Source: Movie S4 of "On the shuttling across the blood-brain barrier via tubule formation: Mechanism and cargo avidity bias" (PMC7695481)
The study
The authors use synthetic vesicles (polymersomes) carrying different numbers of angiopep-2, a peptide that binds the receptor LRP1, to study how cargo is handled by mouse brain endothelial cells (bEnd3) grown as a polarized layer on a porous transwell membrane, a model of the blood-brain barrier.

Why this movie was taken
To follow the polymersomes live at super-resolution. Those used here (A22-P) carry on average 22 peptides each, are loaded with the fluorescent platinum dye PtA2, and were added to the apical side. Fast STED, about 6.7 s per volume, about 6.5 min; clock in h:min:s at the bottom. It is a single side-view 3D surface rendering of a section of one cell; only polymersome signal is drawn, not the cell or its membranes. Colour gives depth, not brightness: blue 0 µm to red about 7 µm. The box is roughly 3.5 by 3.7 by 7.7 µm; z is horizontal, and its printed numbers run opposite to the colour scale. The legend of the related figure defines depth as distance from apical to basal, but neither side is labelled in the frames.

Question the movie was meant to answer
How is the polymersome signal arranged through the depth of the cell, and does its amount, shape or position change over time?

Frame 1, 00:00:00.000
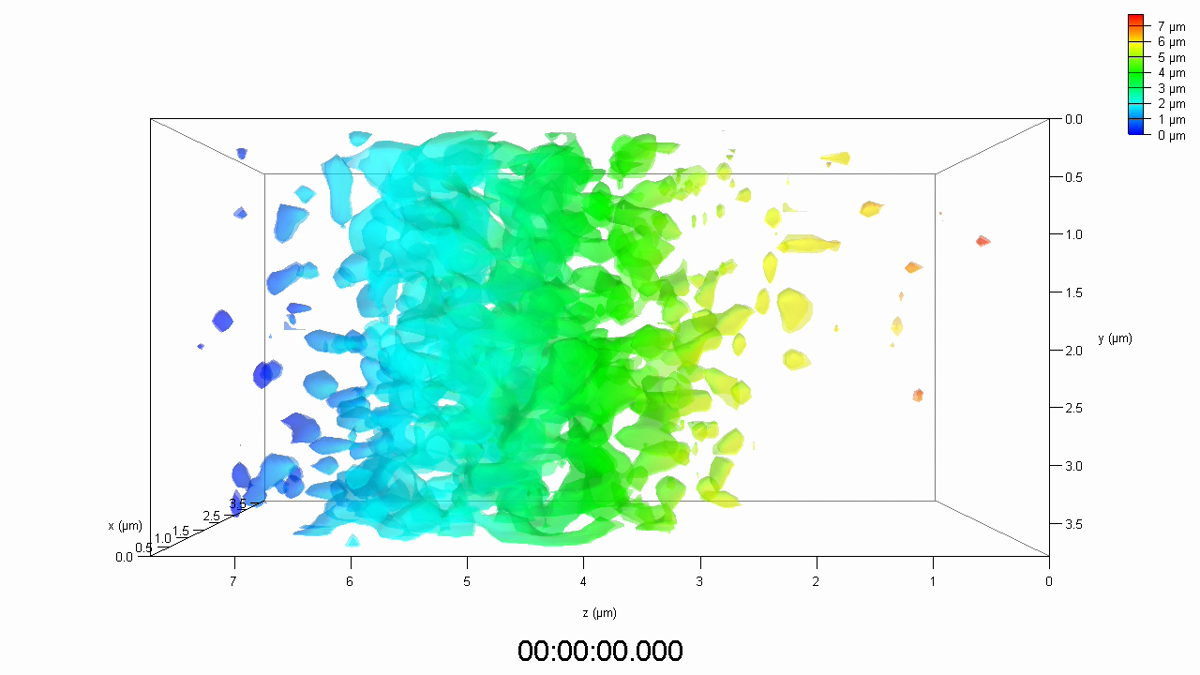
Brain endothelial cells seal the blood-brain barrier with tight junctions, so large cargo has to cross through the cell body. LRP1, a recycling receptor, binds ligands at the surface and carries them inward. From other work, its cargo may be sorted to lysosomes, returned, or released on the opposite side, and the carriers may be small vesicles or membrane tubules. Binding strength probably biases that choice: a polymersome with about 22 angiopep-2 peptides can engage several receptors at once. The movie asks how such cargo is arranged through the cell's depth and whether that arrangement shifts within minutes.

At the start of recording, the cell section already holds abundant cargo, so the film does not catch first uptake. PtA2 signal forms a dense, perforated, largely connected mass between roughly 1.5 and 4.5 µm depth, breaking into separate, often elongated bodies on both sides and only a few specks beyond 6 µm. Bodies hundreds of nanometres long probably contain many polymersomes, in tubules or in crowded vesicles and endosomes. The surface threshold and poorer axial resolution could also merge neighbours or stretch them along depth. With no membrane drawn, the outlying pieces cannot be assigned to the cytoplasm, the cell surface or the outside, and one frame gives no direction of transport.

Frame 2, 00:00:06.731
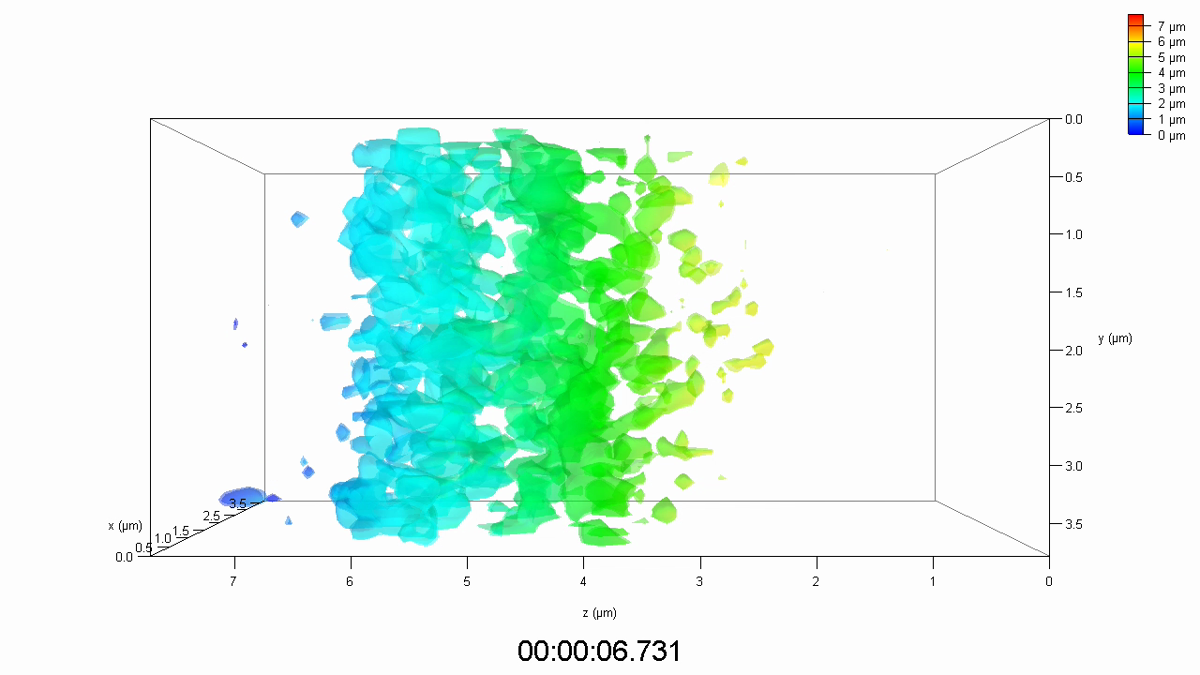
The cell keeps its main polymersome load in the same depth band, about 1.5 to 4.5 µm, but the cargo at the edges thins within one volume. Most separate bodies shallower than about 1.5 µm are no longer drawn, and those beyond about 5.5 µm are gone. The connected mass also looks more broken up, with wider gaps near 3 µm depth.

Motor-driven endosomes in other cells can cover several micrometres in 6.7 s, so some pieces may have moved, fused with the main mass or left the section, but individual bodies cannot be matched between the two volumes. One-way transport should deplete one side and fill the other; here both sides lose signal and neither visibly gains. That pattern fits PtA2 bleaching, which would drop dim objects below the surface threshold, at least as well as clearance. The persistent band is therefore firmer evidence than the lost fragments, and net crossing is not shown.

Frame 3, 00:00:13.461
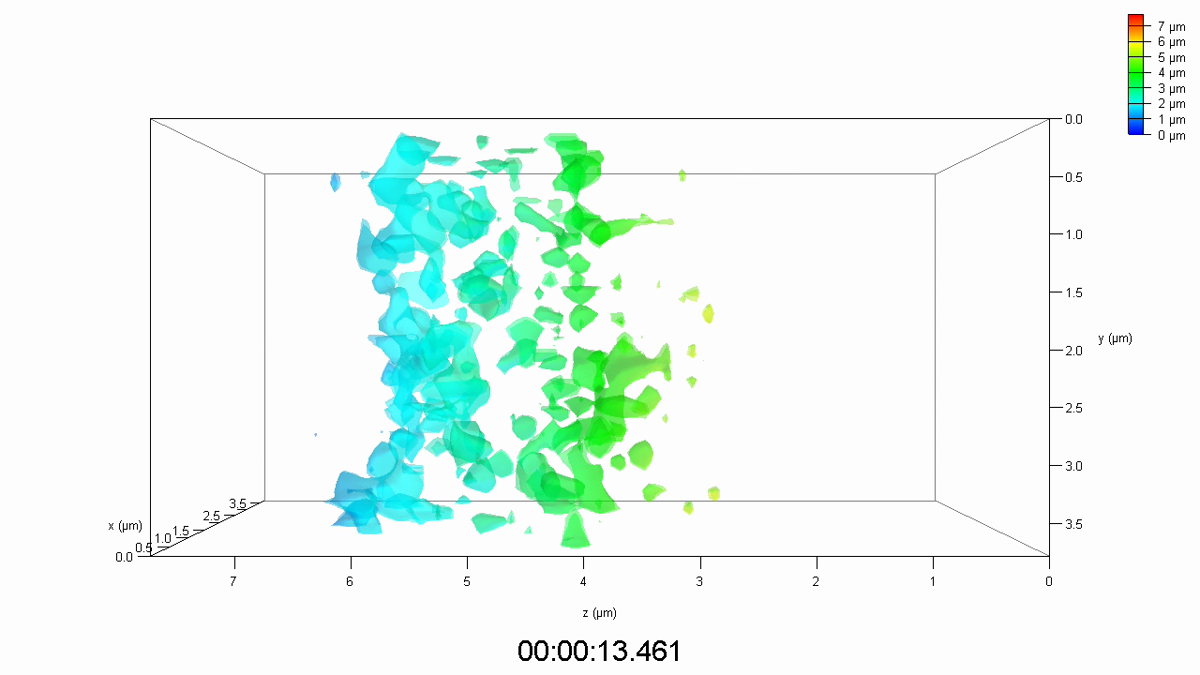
The cell's cargo now resolves into two layers, at about 1.7–2.8 and 3–4.1 µm depth, with only scattered bodies between them. The gap hinted at near 3 µm has widened because signal is lost throughout the band, which corrects my view of it as a stable mass. The layers may be polymersomes concentrated toward opposite faces of a thin endothelial cell, but no membrane is drawn to test this.

Release on one side should shift the remaining signal toward that side, yet both layers shrink in place. Lysosomal breakdown usually takes far longer than 6.7 s. A fall in detected signal, from PtA2 bleaching or a change in focus or excitation, is therefore the likeliest main cause, though some cargo may also have moved.

The surviving bodies include compact pieces and elongated or branched ones, one tapering toward greater depth. These fit tubules or clustered vesicles, but a threshold cutting through crowded cargo could draw the same shapes. Polymersome crossing is still not shown.

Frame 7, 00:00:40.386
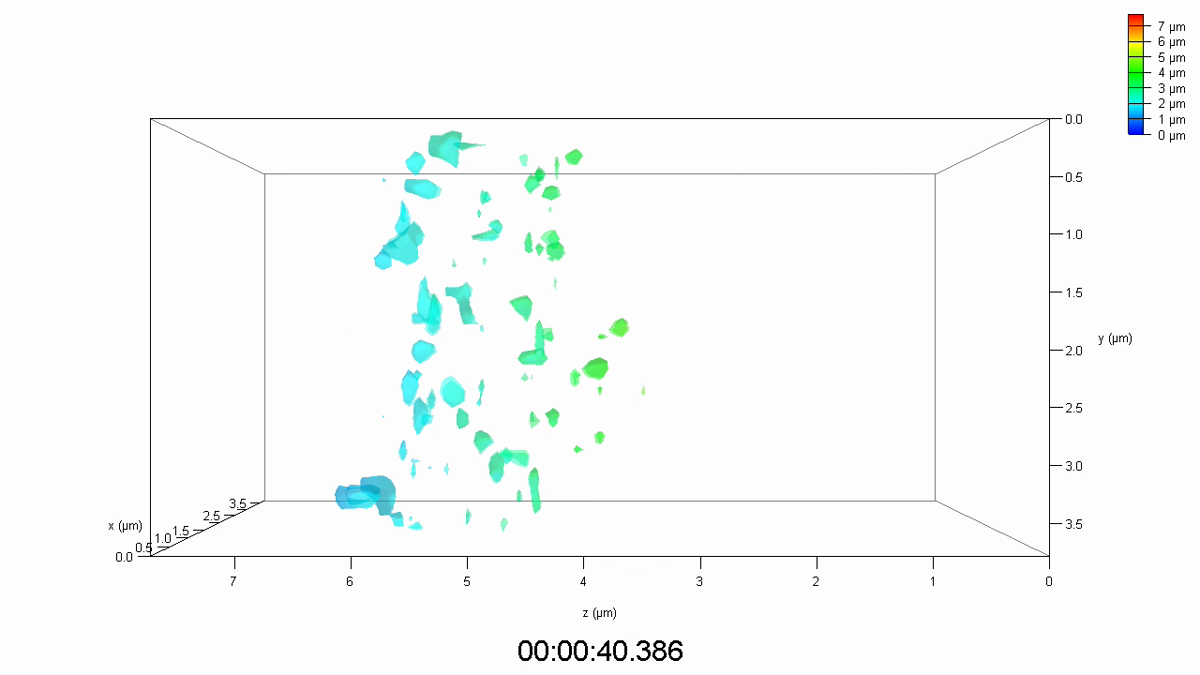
The cell's drawn cargo does not decline steadily: it rebounds through both layers at about 27 s, nearly filling the gap between them, then falls until only scattered bodies remain at 40 s. Bleached PtA2 would not normally recover like this, so bleaching alone cannot explain the losses.

Both layers gain and lose signal together, whereas polymersomes passing from one to the other should make them change in opposite directions. Fresh uptake followed by release would have to refill and empty the whole depth within a few volumes, which seems unlikely. A swing in detected intensity or focus, amplified by the surface threshold, is a simpler guess, though exchange with neighbouring parts of the cell remains possible.

The layers recur, but few single bodies can be followed: outlines in successive volumes match only weakly. Cargo bodies either move farther than their own width, about 0.2 µm, in 6.7 s or are redrawn by noise. A cluster near 1.5–2 µm depth stays in the same corner; at 40 s, seen from below in the companion rendering, it is separate bodies strung along roughly 2 µm of the section's edge. It is therefore probably a cargo-rich zone rather than one endosome. Net crossing remains unshown.

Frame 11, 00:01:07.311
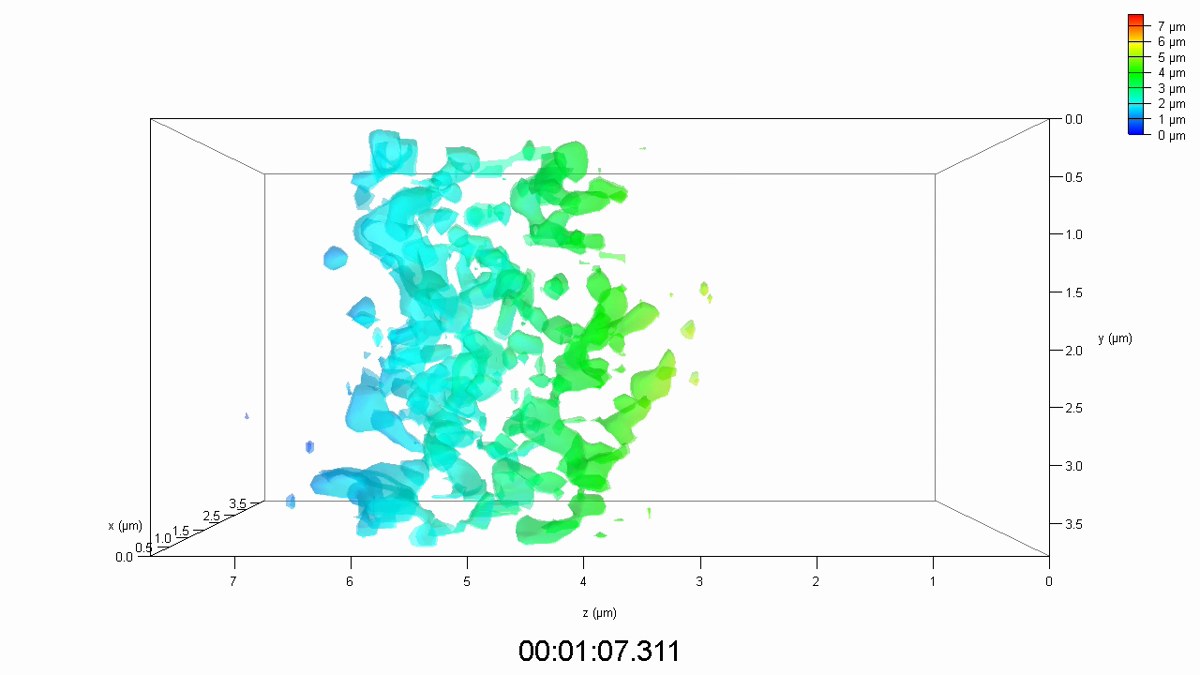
The cell's detectable cargo nearly vanishes and then returns: only a few bodies remain at 47 s, both layers are rebuilt by 1:01, and by 1:07 a connected network spans about 1.5 to 4.2 µm depth. Irreversible bleaching or degradation cannot explain such a recovery.

The order is informative. The two layers reappear together and the space between them fills last, whereas a pulse of polymersomes entering at one face should fill the depth in sequence, unless it crosses within one 6.7 s volume. Cargo is therefore probably densest in the layers and sparser, not absent, between them, so the gap I treated as separating two layers may partly reflect the threshold. Rising detected signal would reveal the layers first. Real recruitment from both faces or neighbouring cytoplasm remains possible.

The shallow corner is still marked at the minimum, so cargo is probably dense there. From below, however, it holds a few separate bodies whose number, shape and position change from volume to volume, so the place persists rather than any one carrier. The branched pieces fit tubules or crowded endosomes, but net crossing is still not shown.

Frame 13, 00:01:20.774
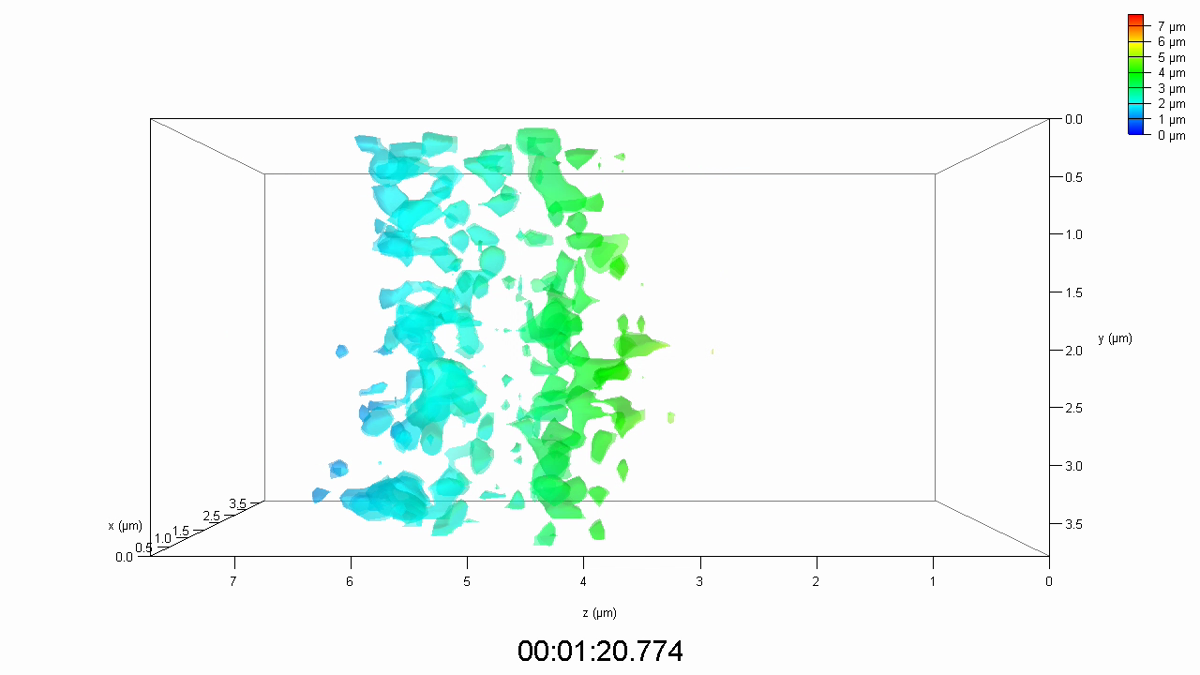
The endothelial cell's cargo separates again into two layers, at about 1.7-2.8 and 3.2-3.9 µm depth. The space between them empties in steps: at 1:14 several bridges of signal still join the layers, and by 1:20 only small bodies and specks lie near 3 µm. The middle filled last as signal rose and now clears most as it falls, which supports sparser cargo there. Similar depths recurring across cycles suggest a lasting arrangement, perhaps polymersomes gathered near opposite faces of a thin cell.

The lost bridges could be tubules that broke or emptied, but sparse vesicles falling below threshold would look the same. Cargo moving from one layer into the other should enlarge the receiver, yet both layers thin and fragment, and the deepest projections shrink too. The shallow corner zone stays loaded; from below it is a band more than 1 µm long at 1:14 that breaks up by 1:20, too long and changeable for one ordinary endosome. Net crossing remains unshown.

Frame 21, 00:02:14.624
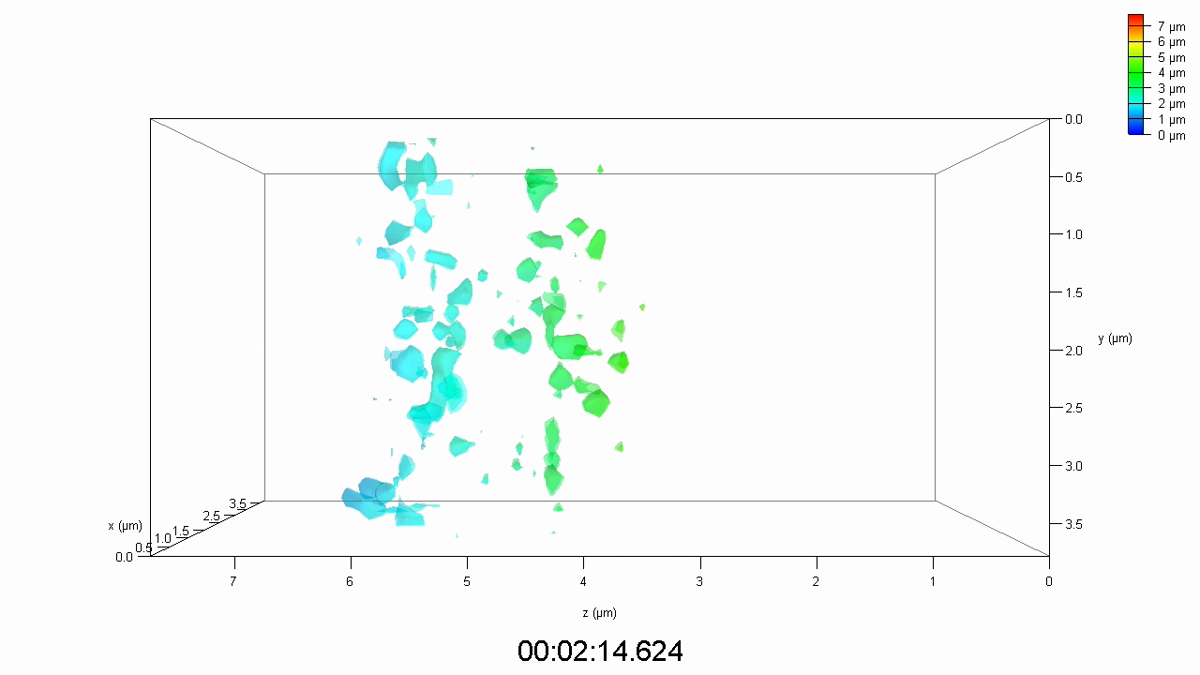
The cell keeps its cargo in the same two layers, at about 1.8-2.6 and 3.2-3.6 µm depth, through two more rises (1:27 and 1:47), then thins to scattered bodies by 2:14. The layers return to similar depths and fade together, so polymersome signal is not visibly passing from one side to the other. The shallow corner remains locally rich in cargo, though as several changing bodies rather than one carrier.

At 1:40 both layers are patchy, yet elongated and branched bodies occupy the space between them, especially in one half of the section. That does not fit a middle that always clears first: a fixed, sparser middle seen through a changing threshold should not look like this. Cargo may briefly enter the middle in tubules or clustered vesicles, probably on top of whole-volume swings in detection. Because few outlines carry over from one volume to the next, sampling noise could also do it. These bodies cannot be traced to either layer, and by 1:54 the gap is mostly clear, so neither direction nor net crossing is shown.

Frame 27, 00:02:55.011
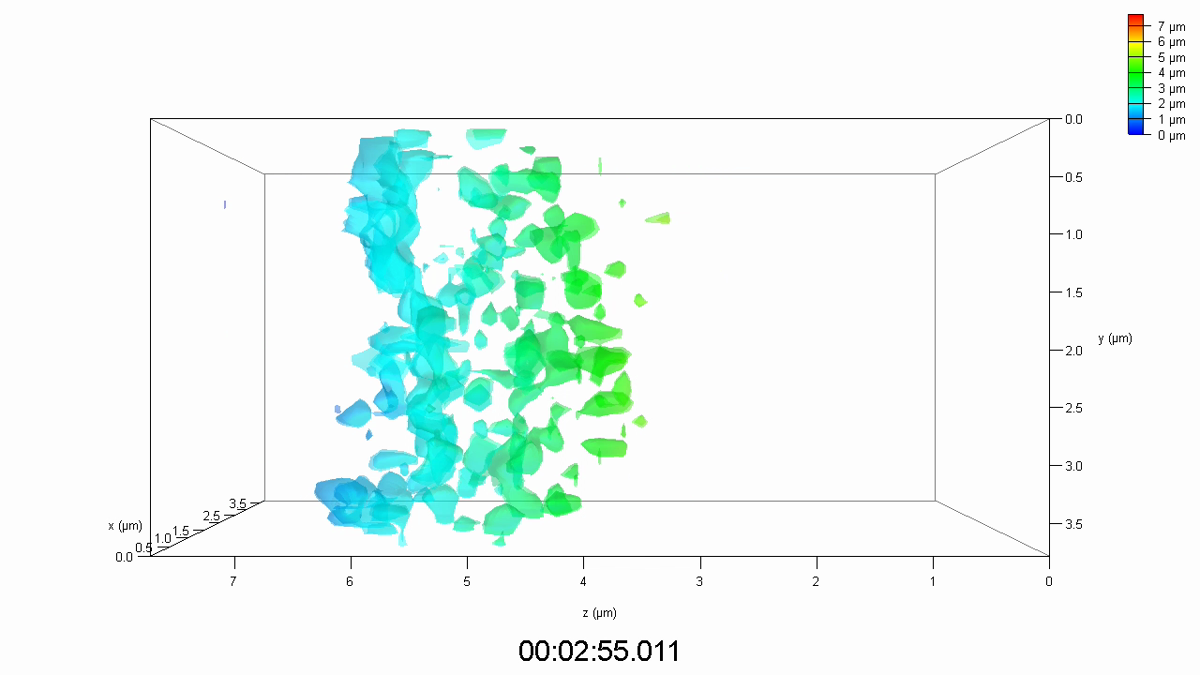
The endothelial cell's polymersome signal falls to a few bodies at 2:28, then rebuilds by 2:55 with the layers in the same order. Both layers regain signal from 2:34 and are dense at 2:48, with a sparser middle. This repeats the earlier cycles, so the two-layer arrangement is probably real, while the synchronous rise still looks partly like a swing in detection.

The last step differs. By 2:55 the middle is about twice as full as at 2:48, while the deeper layer is looser and covers about a fifth less and the shallower one stays dense. A uniform rise in detection should not loosen one layer while filling the middle, so some cargo may have redistributed, perhaps from the deeper layer, in vesicles or short tubules. No body can be traced across the gap, and volume-to-volume noise could do the same.

The corner zone survives the minimum, with a thin process pointing shallower at 2:41 and a separate body beyond it at 2:48 that is gone by 2:55. From below it is a looped, then lobed band over a micrometre long, redrawn in every volume, so budding from a single endosome is not a safe reading. Net crossing remains unshown.

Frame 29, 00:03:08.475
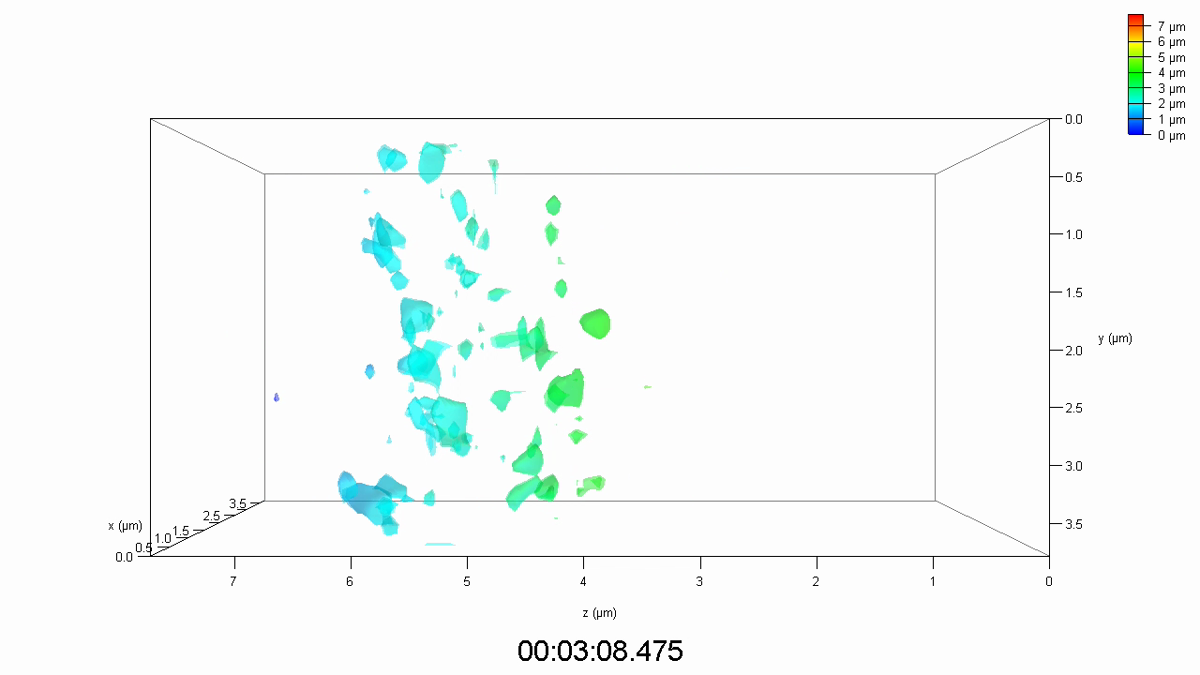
The endothelial cell's cargo draws back into two distinct layers by 3:01, then both break into scattered bodies by 3:08. In the first step the middle clears and the shallower layer thins, while the deeper layer becomes narrower and better connected and keeps its coverage. A uniform fall in detection could empty the middle but should not join up the deeper layer. Vesicles or short tubules may therefore have merged back into it, making the loosening at 2:55 a brief local exchange rather than lasting departure. Volume-to-volume noise could also do this: outlines at 2:55 and 3:01 match hardly at all, and no body can be followed.

The second step hits both layers together with neither gaining, again more like a detection swing than release on one side.

The corner zone appears as two pieces at 3:01 and as one elongated cluster at 3:08, but from below each is several bodies lying side by side. Such regrouping needs no splitting or rejoining of one carrier. Net crossing remains unshown.

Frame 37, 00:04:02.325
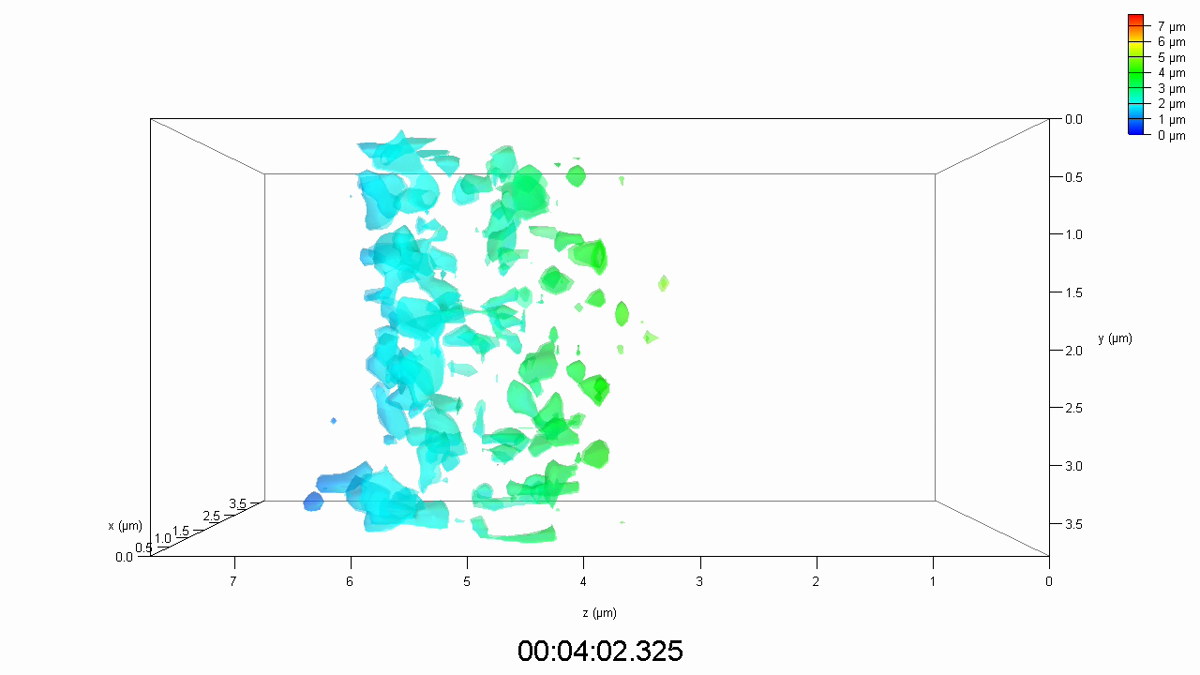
The endothelial cell only partly rebuilds both cargo layers by 3:15, drops to scattered bodies from 3:28 to 3:42, then recovers to its fullest state in this interval by 4:02, still well below the opening. Layer order survives and both sides rise and fall together, so this still looks largely like a detection swing rather than transfer across the cell.

The layers differ in the last step. From 3:55 to 4:02 the shallower layer becomes nearly continuous, while the deeper one spreads into many bodies at about 2.8-4.3 µm. Rising detection could reveal dim outliers, but not easily break up the deeper layer's compact central cluster. This resembles 2:55, so polymersomes in vesicles or short tubules may redistribute locally there; none can be traced.

The corner zone keeps its cargo. Separate bodies lie on its shallower side at 3:28, when signal is low, but not at 3:15 or 3:55, when it is higher. Threshold alone explains that poorly, so small carriers may move around this cargo-rich part of the edge, unless noise draws them. Separate bodies recur at 4:02, beside a process; net crossing remains unshown.

